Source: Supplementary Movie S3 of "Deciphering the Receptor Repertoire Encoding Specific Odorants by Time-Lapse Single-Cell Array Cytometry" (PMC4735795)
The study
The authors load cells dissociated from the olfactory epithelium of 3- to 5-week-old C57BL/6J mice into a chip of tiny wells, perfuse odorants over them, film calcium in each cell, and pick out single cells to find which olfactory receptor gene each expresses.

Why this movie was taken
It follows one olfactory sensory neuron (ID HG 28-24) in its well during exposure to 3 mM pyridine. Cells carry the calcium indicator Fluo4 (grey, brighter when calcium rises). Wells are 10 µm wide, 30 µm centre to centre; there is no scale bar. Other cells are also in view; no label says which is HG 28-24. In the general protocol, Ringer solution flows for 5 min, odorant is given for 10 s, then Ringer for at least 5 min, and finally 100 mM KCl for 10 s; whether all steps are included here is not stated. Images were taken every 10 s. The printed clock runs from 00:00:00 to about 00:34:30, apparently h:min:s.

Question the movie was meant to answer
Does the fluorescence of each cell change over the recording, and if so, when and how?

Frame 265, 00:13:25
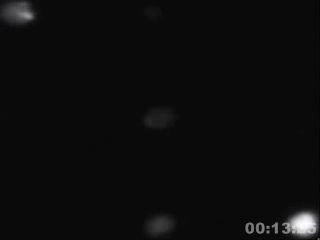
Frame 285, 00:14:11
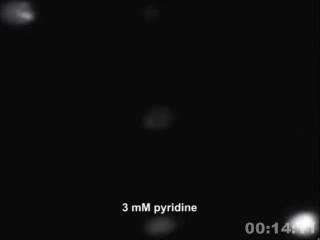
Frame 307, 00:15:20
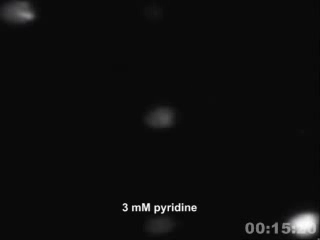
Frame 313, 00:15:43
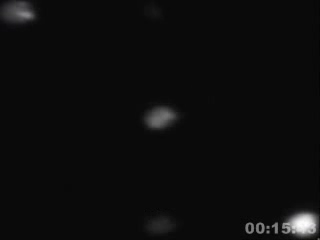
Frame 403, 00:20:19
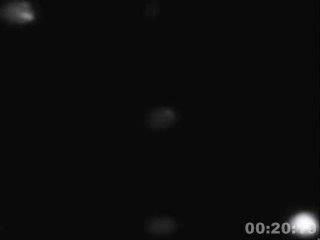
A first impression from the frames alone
The pyridine response has two phases, and the larger one develops as the odorant caption goes off. Seen: after 3 mM pyridine the soma is clearly brighter at 00:14:34 (about 3.4-fold) and partly falls by 00:15:20 with the caption still on. It rises again to a higher peak (nearly fivefold at 00:16:06) around and after caption removal. Established: calcium-calmodulin desensitises the cyclic nucleotide-gated channels, and odorants at high concentration can suppress transduction or voltage-gated channels directly. Inference: 3 mM pyridine may both activate the receptor and partly block the channels, so washout would relieve the block and give a rebound. Recovery from desensitisation while odorant lingers, or delayed release from stores, could look the same. If suppression contributes, the peak under odorant underestimates receptor activation and could distort dose ranking. True odorant arrival and departure are not known, so the link to washout is tentative.

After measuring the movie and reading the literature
Several calcium peaks after one pyridine pulse
After one brief pyridine pulse a single smell neuron brightened in three clear successive peaks, but the second rise began before the on-screen label vanished and that label does not show when the odorant was present, so a link to odorant removal is not supported.

What cannot be tested comes first: no odorant concentration was recorded at the cell, no channel-block or pulse-length test was made, and only one cell and one 3 mM pulse are filmed. All causes below are inferred.

Seen. The central cell of Movie S3 brightens 3.4-fold after 3 mM pyridine, falls to 1.75-fold, climbs to 4.7-fold, dips to 3.4-fold, reaches a third peak of 4.3-fold and decays with a small shoulder. Background is flat, pixels do not clip, the outline barely changes and the other cells do not follow it. The first reader's numbers are right, but 'two phases' undercounts. The second rise starts one image before the caption disappears, though its steepest step falls on the image where it goes.

Caption-off is not odorant-off. Every caption lasts about five images, about 90 s on the paper's axis, against a stated 10 s pulse. The 3 mM caption lies about 105 s later than the bar in Fig 6a; the other three agree within about 30 s at onset. Movie and figure disagree about when pyridine was given, so the main support for a washout rebound goes.

The paper already plots this: Fig 6a shows HG 28-24 with the same three peaks. The text read does not discuss their shape.

Explanation. Irregular repetitive activity of the cell itself is narrowly favoured (45%). The one high-K-responsive neighbour bursts without odorant caption, four peaks between images 34 and 47. High-K gives a single peak in 34 of 35 locked cells in S1 and S2. Against it: the central cell does not burst elsewhere in the movie. Multi-peak traces occur in 4 of 4 pyridine-positive cells but clearly in only 2 of 5 ketone responses, by eye, so pyridine dependence is not excluded. Uneven or lingering delivery is close behind (35%): HF 16-08 shares two peak times and a trough with HG 28-24, and IG 04-13 peaks nearby, but the HF/HG match arises in 15% of random shifts and JG 12-28 does not fit.

Odorants blocking CNG channels and calcium-dependent adaptation are established (PMC11446836), but adaptation recovers in about 10 s there, against about 94 s between the first two peaks here. Rebound from block stays possible at 5%.

Limits: coarse sampling, compressed video, figure times read by eye. Verdict: a real, already plotted feature with no support for the washout reading. What is left as new is small: the peak count and the conflict between the movie caption and the figure bar.

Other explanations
1) Uneven, slow or lingering odorant delivery that the cell follows (about 35%, inferred, untested). For: 10 s at 250 uL/min is about 42 uL into 204 uL, turnover about 49 s (arithmetic). In Fig 6a HF 16-08 peaks at about 960 and 1055 s with a trough near 995 s, against 957, 1051 and 995 s for HG 28-24; IG 04-13 has its maximum near 1073 s; two cells not called pyridine-positive have small bumps near 1055 and 1088 s. Against: a crude shift test for HF against HG matches as well in 15% of shifts; picking these features was post hoc; JG 12-28 is near a trough at about 1060 s; high-K by the same system gives single peaks. 2) Calcium-calmodulin desensitisation and recovery while odorant lingers (about 10%): in isolated cells adaptation takes seconds and recovers in about 10 s (review), against about 94 s between peaks 1 and 2 here; it could contribute. 3) Relief of pyridine block at washout, the first reader's idea (about 5%): odorants can excite and also block CNG channels. Against: the rise starts before caption-off; captions last about 5 images (about 90 s) against a stated 10 s pulse; a third peak follows. Block was not tested, so not excluded. 4) Movement, focus, clipping or video coding (about 3%): poor fit to checks and to Fig 6a. Remainder unknown.

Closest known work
Nearest: PMC4735795 (source, opened): same cell and trace plotted in Fig 6a; peaks not interpreted. New here: only the peak count, the caption/bar conflict and the failed washout link. PMC11446836 (opened): review of odorants exciting receptor cells and also suppressing CNG channels, and of adaptation recovering in about 10 s; same candidate mechanisms, but fast currents in isolated cells, and no pyridine or rebound in the parts read. PMC11521970 (opened by keyword): odour-evoked potassium current in mammals, mentions post-inhibitory rebound as a possibility; not single-cell calcium. PMC8046925 and PMC8092659 were opened by keyword with no matching passage. Two ids recalled from memory were not in the open collection. Ten searches showed no paper on a pyridine washout rebound.

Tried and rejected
Two-phase on/off scheme: rejected, three peaks plus a shoulder. Global brightness, clipping or movement: rejected as main cause. Caption-off as washout time: rejected, all four captions last 28-30 file frames and the 3 mM caption is about 105 s later than the figure bar. First neighbour trace overlapped caption text by two rows; re-measured without it, the burst stands and its peaks move to images 34, 37, 45, 47. Neighbour and top-left cell correlate at 0.86 over images 44-65, both slowly declining; unexplained, possibly shared drift. Shared forcing between HF and HG: 15% by chance, not rejected. S2 detections: 58 candidates, of which 25 below 5 grey levels were dropped, 25 were high-K-locked and 8 peaked at other times (1 of those with two peaks).

